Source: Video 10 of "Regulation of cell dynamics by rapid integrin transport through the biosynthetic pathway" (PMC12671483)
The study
The authors follow newly made integrin α5, a subunit of the fibronectin receptor α5β1, from the endoplasmic reticulum (ER) to the cell surface in cultured human U2OS cells. They use the RUSH system: integrin α5 carrying EGFP and a streptavidin-binding peptide (RUSH-α5) is held in the ER by a streptavidin-KDEL hook. Adding biotin releases it all at once.

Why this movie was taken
To watch RUSH-α5 at the bottom of the cell after release. Cells sit on fibronectin (10 µg/ml). TIRF microscopy lights up only a thin layer next to the coverslip. The single channel is RUSH-α5 (EGFP), apparently in inverted grey, so darker means more signal. EGFP is visible inside the cell as well as on its surface, so signal alone does not prove surface exposure. There is no separate adhesion or ER marker. Biotin was added after the 0 min time point; the printed clock runs from 3 to 52 min after biotin, one frame per 30 s. Scale bar 10 µm.

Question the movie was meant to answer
After release, does the RUSH-α5 signal near the coverslip change, and if so when and where in the cell?

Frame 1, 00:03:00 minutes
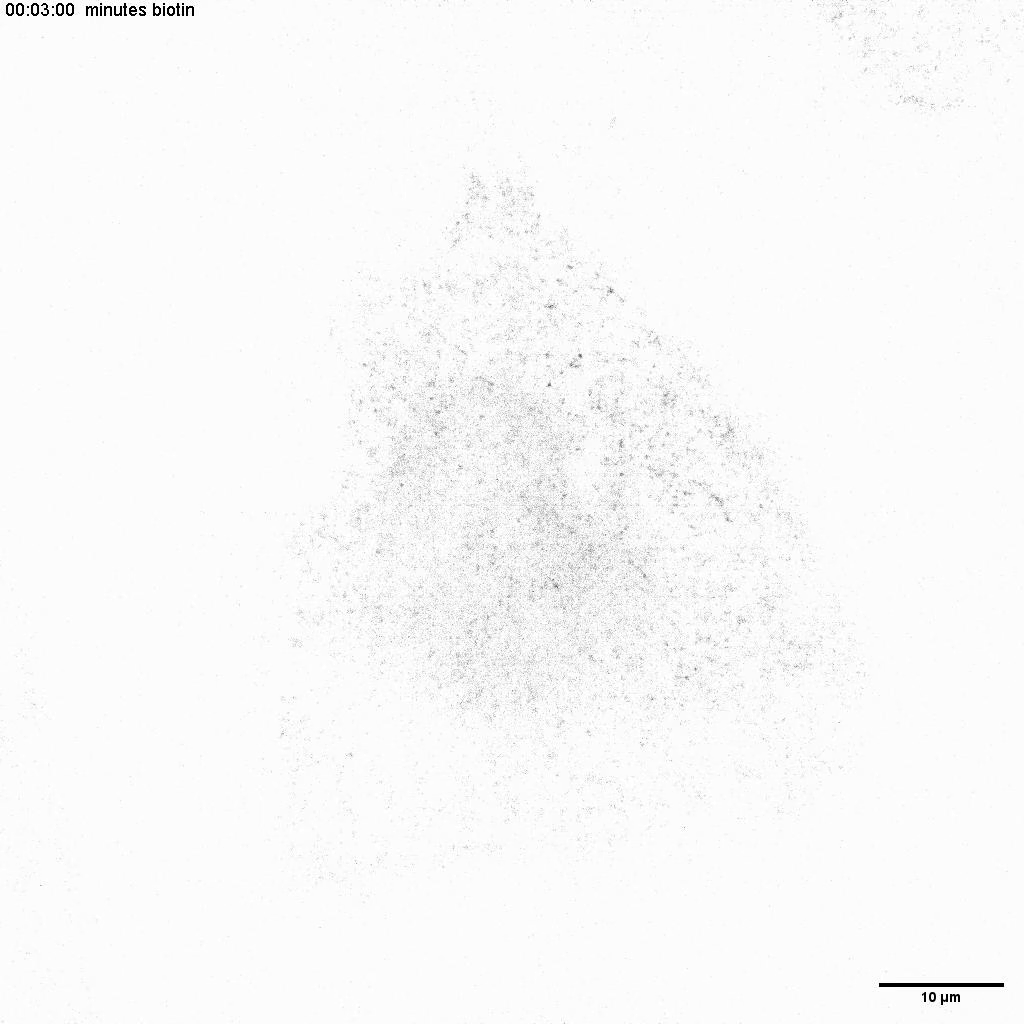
Integrin α5 is made in the ER, where it pairs with β1; the α5β1 dimer normally travels through the Golgi to the plasma membrane, binds fibronectin and links it through talin and other adaptors to actin in adhesions. Here the streptavidin-KDEL hook has held newly made RUSH-α5 in the ER, and biotin, by outcompeting the streptavidin-binding peptide, has just begun to free it as a synchronised cohort. The experiment asks when, and at which part of the basal side, that cohort appears. A secreted RUSH cargo in other cells reaches the Golgi within 10 minutes and is mostly released by about 35 (PMC6605799), and in a companion confocal recording RUSH-α5 itself gathers beside the nucleus, in a Golgi-like structure, from about 4 minutes. Timing alone is therefore a weak guide to route.

At 3 minutes, most RUSH-α5 is probably still in the ER. This spread, roughly triangular cell shows only weak basal signal: a fine haze beneath its central region, and scattered puncta and short, broken segments thinning toward the margins. That pattern fits ER lying close enough to the coverslip to be excited, with the haze perhaps coming from thicker, deeper ER; some puncta could be ER exit sites or early carriers. A short curved segment on the upper flank and another near the centre could be ER or a little α5 that leaked to adhesions before release. No clear set of elongated, radially aligned plaques marks the periphery, so RUSH-α5 has not visibly concentrated there. The adhesions themselves, presumably built with unlabelled endogenous integrins, may already be there unseen.

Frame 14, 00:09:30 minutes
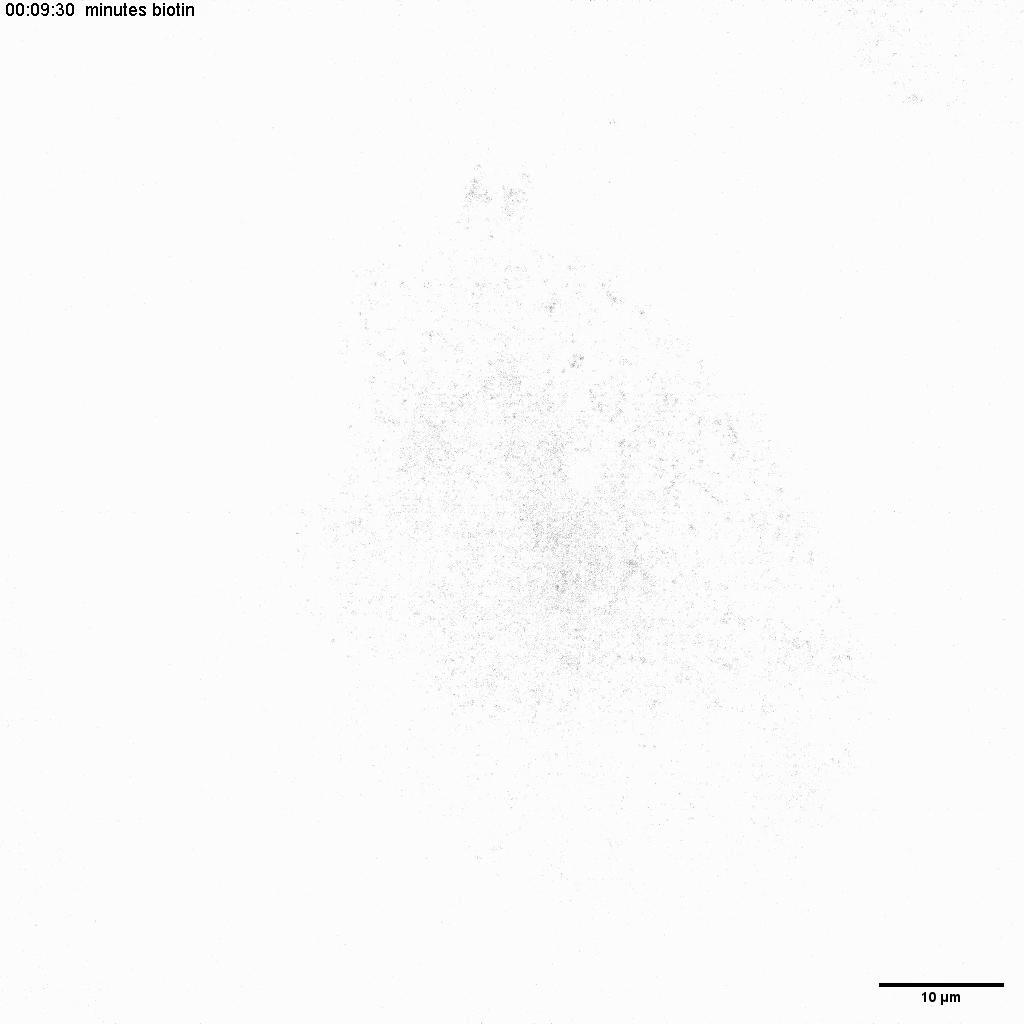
RUSH-α5 makes no net gain near the coverslip over this interval, as expected if the freed cohort is still in the ER or moving to a Golgi that mostly lies above the TIRF layer. In a companion confocal recording of the same cargo, a juxtanuclear, Golgi-like structure fills from about 4 to 7.5 minutes while the ER signal declines more gradually.

Here the loss is a step rather than a decline: basal signal roughly halves between 4 and 5 minutes, as the image blurs and the neighbouring cell dims too, then stays almost flat to 9.5 minutes, with a faint patch persisting beneath the cell centre. A focus or illumination shift probably explains most of this, so neither the rate nor the extent of ER exit can be read from it.

Several puncta, the small clusters at the cell's apex and the short segments on the upper flank and near the centre stay in place, fitting fixed ER patches, ER exit sites or a little α5 already held in adhesions better than travelling carriers. The lower corner of the sparse side loses nearly all its faint signal; it may be withdrawing, but the dimming hides the timing. No plaques have built up at the margin, so there is still no visible sign of released α5 accumulating in adhesions.

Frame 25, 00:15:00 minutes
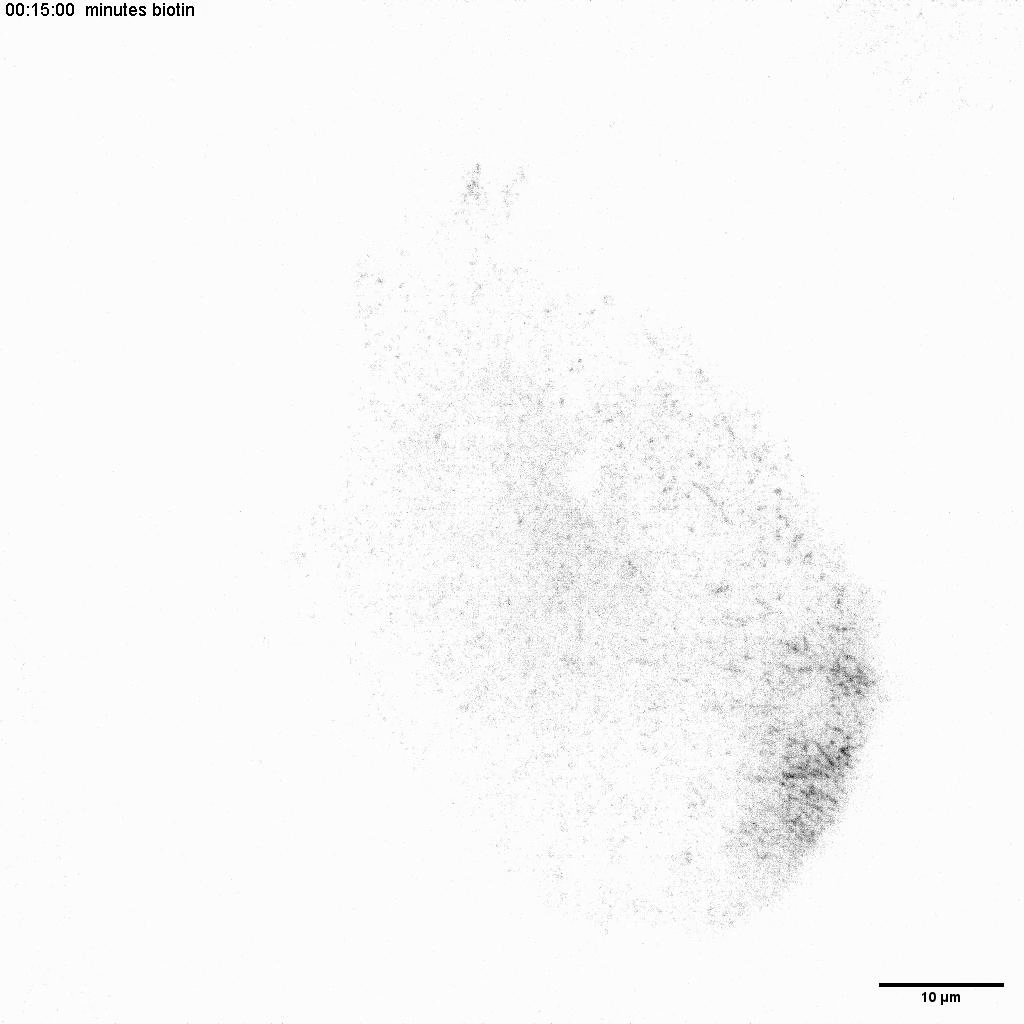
RUSH-α5 now accumulates at one side of the basal periphery, the first clear gain since release. A faint patch at this margin at about 10–10.5 minutes is joined by a second by 11.5–12 minutes, and both darken steeply from 13 to 15 minutes into short streaks, many pointing inward from the edge, over a diffuse background. The gain here is well over tenfold. That pattern fits α5 collecting at or beside adhesions, though without an adhesion marker this is inference. Smaller puncta and segments strengthen along the adjoining flank, while the opposite margin stays sparse.

The cell is also spreading on this side: as the signal rises, the loading edge moves out by roughly 2–3 µm and the lower margin by more, although very dim membrane could have been missed earlier. Protrusion and α5 arrival therefore begin together as far as can be seen. The central haze rises less than twofold and the neighbouring cell does not brighten, so a whole-field focus shift is unlikely.

The onset does not settle the route. In a companion recording the Golgi-like pool is full by 5–8 minutes and peripheral α5 rises from about 12.5–14, so fast conventional transport fits; and post-Golgi carriers of other RUSH cargoes fuse preferentially near focal adhesions (PMC6605799). Local delivery from peripheral ER remains possible. Nor can this signal separate surface integrin from ER or vesicles just above the membrane.

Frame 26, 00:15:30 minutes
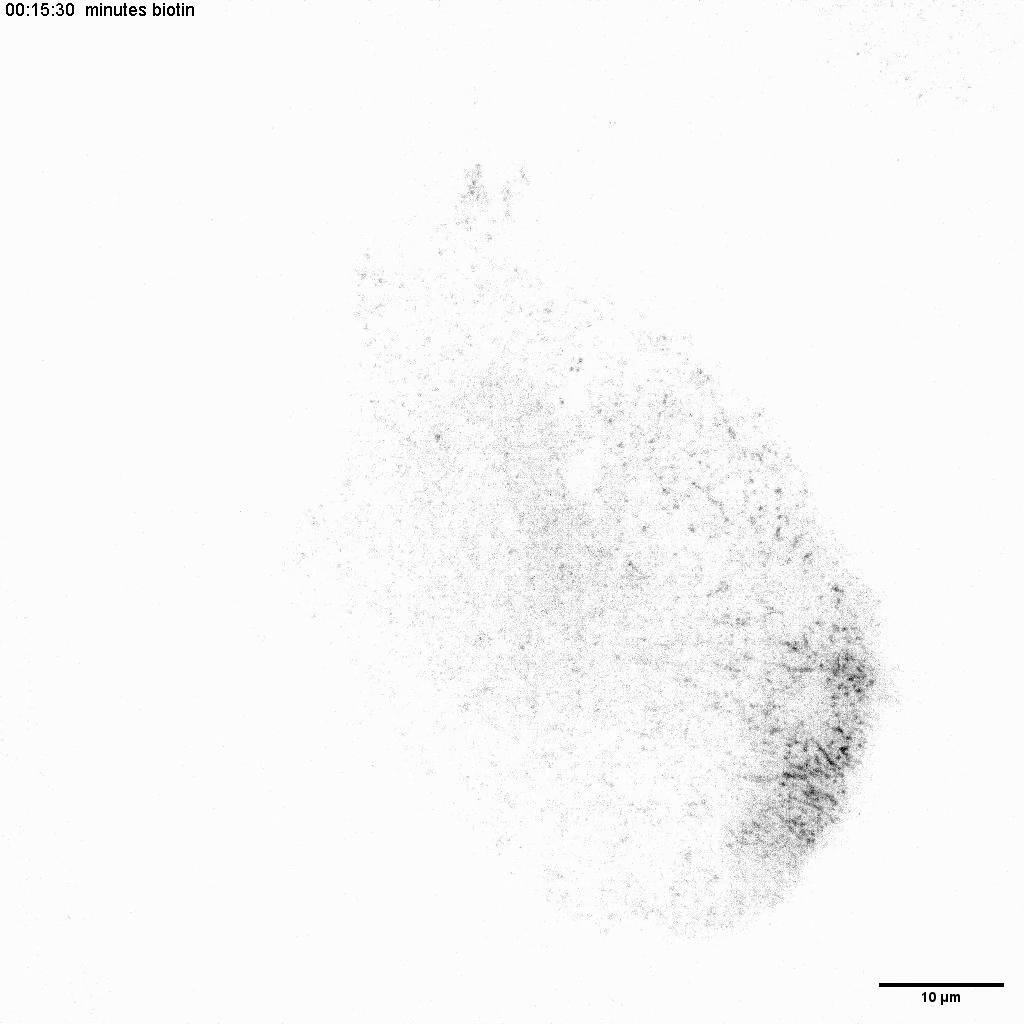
RUSH-α5 keeps loading the same margin without a pause: within 30 seconds its two dense patches brighten by roughly a fifth to a quarter, and the strip of edge between them by about a third, while the cell centre gains under a tenth. The main inward-pointing streaks, including the oblique one nearest the edge, keep their position and direction. Growth at fixed sites fits α5 being retained at anchored structures such as adhesions better than carriers passing through, although stable ER lying over adhesions could look the same.

The filling between the patches shows accumulation joining up along the margin rather than staying in two spots. On the adjoining flank, many small puncta shift or change strength, but a thin curved segment stays in place, as it has since 3 minutes. Such persistence makes a travelling tubular carrier unlikely; an adhesion that already held some α5, or a stable ER element, fits better.

The central haze and opposite margin remain weak, and no carrier track links centre to edge. At one frame per 30 s, however, fast carriers could easily be missed, so the route remains open.

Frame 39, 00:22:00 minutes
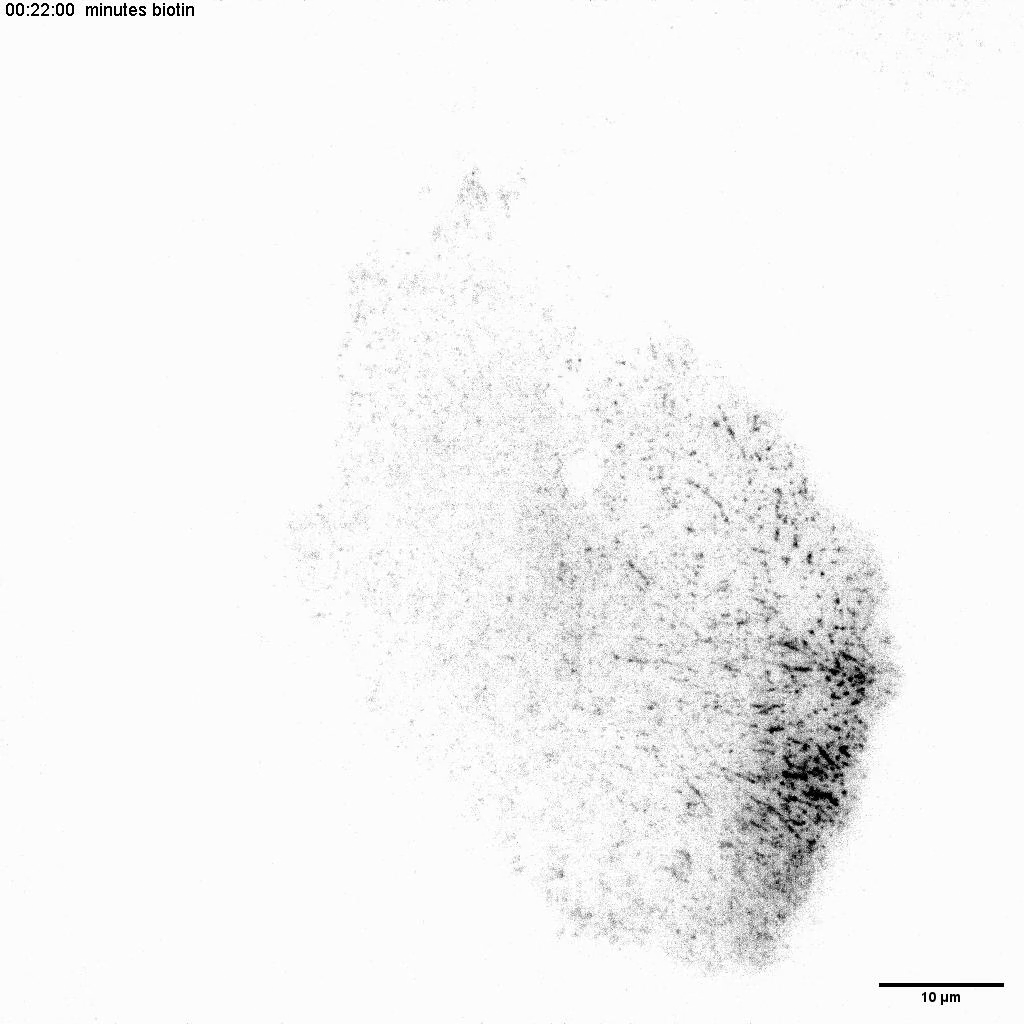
RUSH-α5 keeps loading into the same side of the cell, and the early streaks mature into dense, discrete plaques. Those at the two original patches darken where they stood, while new short, elongated spots appear between them, further inward and along the adjoining flank. Growth at fixed sites fits capture of arriving α5β1 by fibronectin-bound adhesions, though surface exposure remains unproven here. Companion recordings support this reading: adhesion-shaped streaks of pH-sensitive α5 brighten over a similar period, and α5 forms streaks in cells on fibronectin but stays diffuse at the edge of a cell on collagen. Images soften briefly near 19–19.5 minutes, so part of the sharp gain by 20–21 minutes is probably focus recovery.

The edge beside the upper patch and the lower end of the cell creep outward by about 3 µm, and diffuse α5 fills the lower margin, perhaps as mobile, unbound receptor. Protrusion and α5 accumulation therefore share a side, but which drives which is unknown.

The thin flank segment persists in place, as an adhesion would. The opposite margin stays weak. By now Golgi-derived cargo is probably contributing, so continued loading does not settle the route.

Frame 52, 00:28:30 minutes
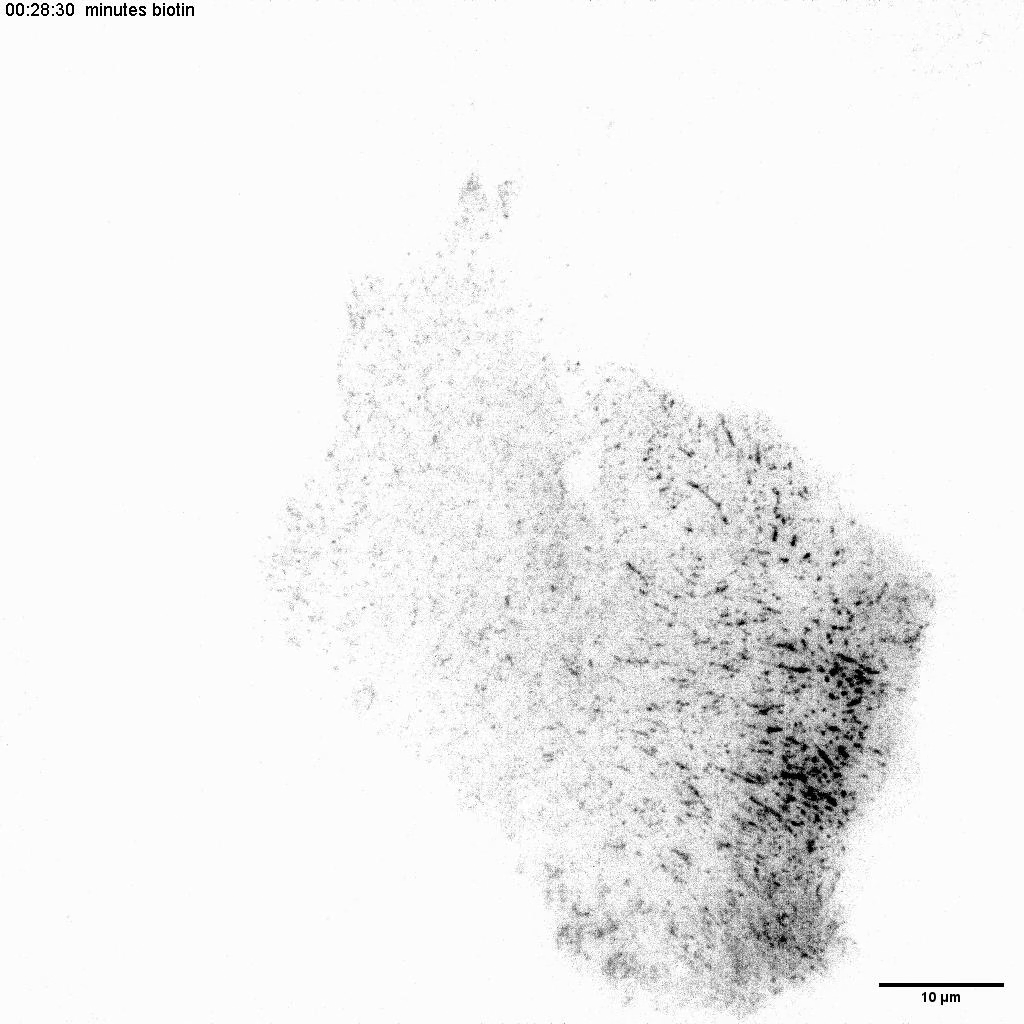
The cell now pushes its α5-rich side outward faster, and RUSH-α5 follows into the new basal area. From about 23–24 minutes a lamella grows beyond the upper plaque patch, advancing roughly 4 µm; it carries diffuse α5 first, then short streaks near its tip by 27–28.5 minutes. This order fits mobile receptor entering a protrusion and then being caught at young adhesions, although vesicles or ER within it could add to the haze. Repeated focus softening from 24 to 26 minutes may have hidden the first streaks, but at 25 minutes older plaques are resolved while the lamella is still mostly diffuse. The older plaques stay put as the edge moves past them, as substrate-anchored adhesions would.

Streaks also become more numerous inward of the dense patches, partly as focus returns, and the lower end spreads further with both haze and clusters until it leaves the field.

The upper flank meanwhile withdraws by several micrometres, while its long inner segment persists, supporting an adhesion. The opposite corner also extends by 2–3 µm yet gains only faint puncta, so protrusion alone probably does not explain strong α5 loading.

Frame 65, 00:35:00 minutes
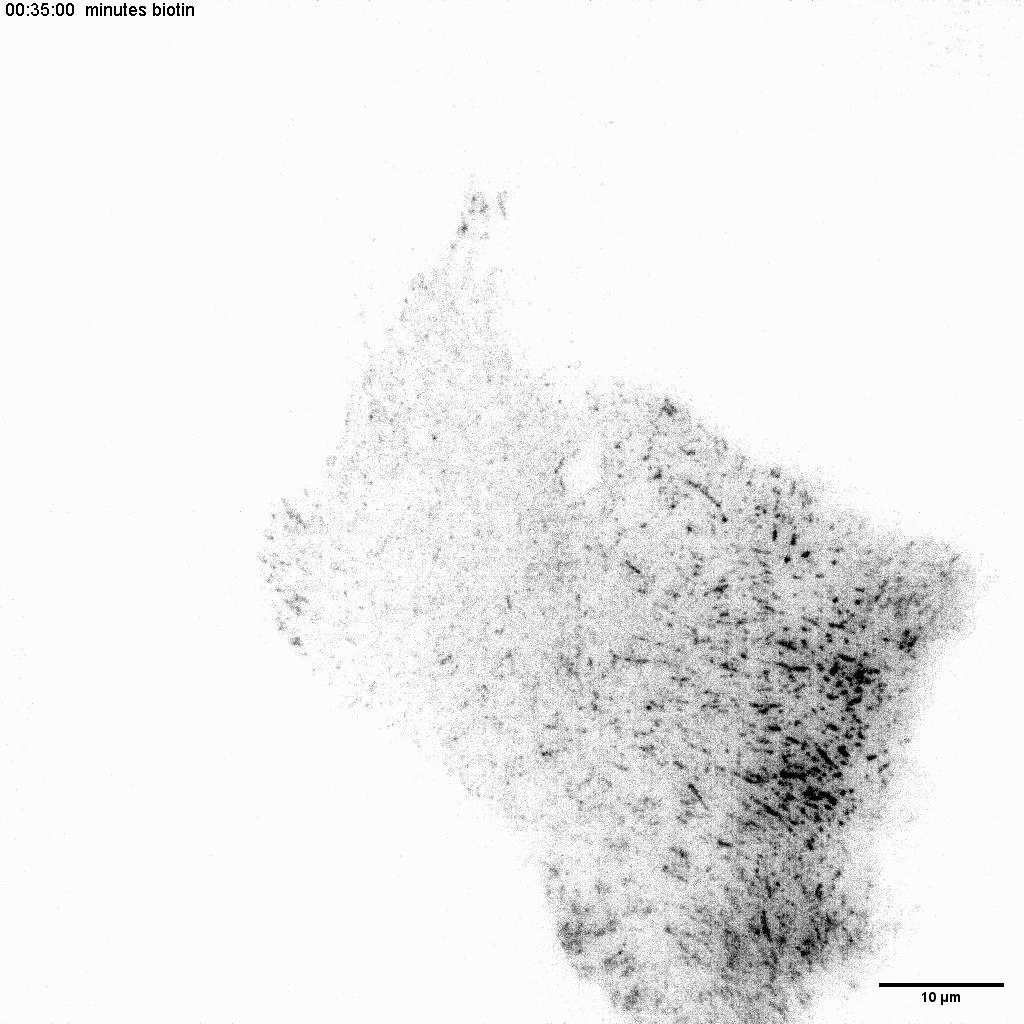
The cell becomes more polarised, and RUSH-α5 now spreads into newer basal sites more than it builds up in the old ones. The lamella advances roughly another 3 µm, carrying diffuse α5 with fine streaks, while a compact cluster strengthens along its lower edge. The lower end also widens and gains streaks. The two original patches hold their plaques in place with no clear net gain, perhaps because arrival and loss now balance, though their darkest spots may be display-saturated.

The flank above the lamella draws back, and several streaks near its edge fade or vanish, as expected if adhesions disassemble there; the long inner segment persists. The far upper margin withdraws by several micrometres too, narrowing the cell toward its apex.

The opposite corner now shows short, modest streaks at its rim, so α5 is no longer confined to one side. Later Golgi-derived delivery, surface diffusion or recycling could supply them. Focus softens near 30.5 and 33 minutes, so dimming then is not receptor loss.

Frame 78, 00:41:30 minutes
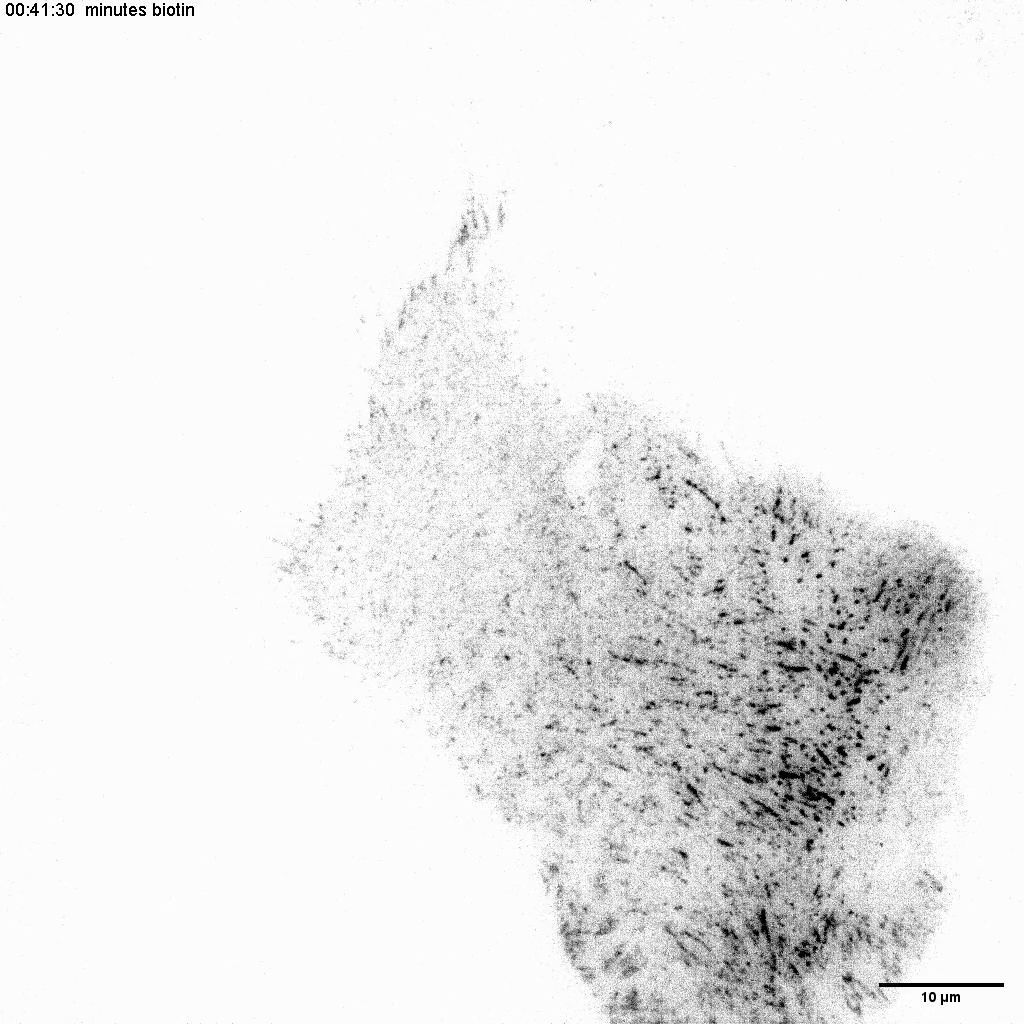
The cell keeps polarising, and the lamella converts from a region of mostly diffuse RUSH-α5 into one with organised adhesion-like streaks. Rim spots appear by 36–38 minutes, the compact cluster along its lower edge lengthens, and by 41.5 minutes parallel streaks point toward the advancing tip amid haze. That fits receptor captured at young adhesions that elongate under actomyosin tension, though neither actin nor force is visible here.

The bay between lamella and lower end fills with a broad basal sheet, advancing about 3–4 µm, yet carries only faint α5; the lower end beyond it gains streaks. New membrane therefore does not load equally, and adhesions probably lag behind protrusion. Both original patches begin to lose signal, by roughly a tenth, while the region further inward gains about a third and its thin streaks look more continuous. Because loss and gain occur in the same frames, bleaching or focus alone does not explain the shift; receptor may be turning over at the older sites, and inner adhesions may be maturing toward fibrillar ones.

The opposite corner withdraws and loses most of its rim streaks, so its earlier gain was transient; the flank above the lamella also retreats, losing its edge cluster. Softer focus near 39.5–40.5 minutes limits intensity comparisons.

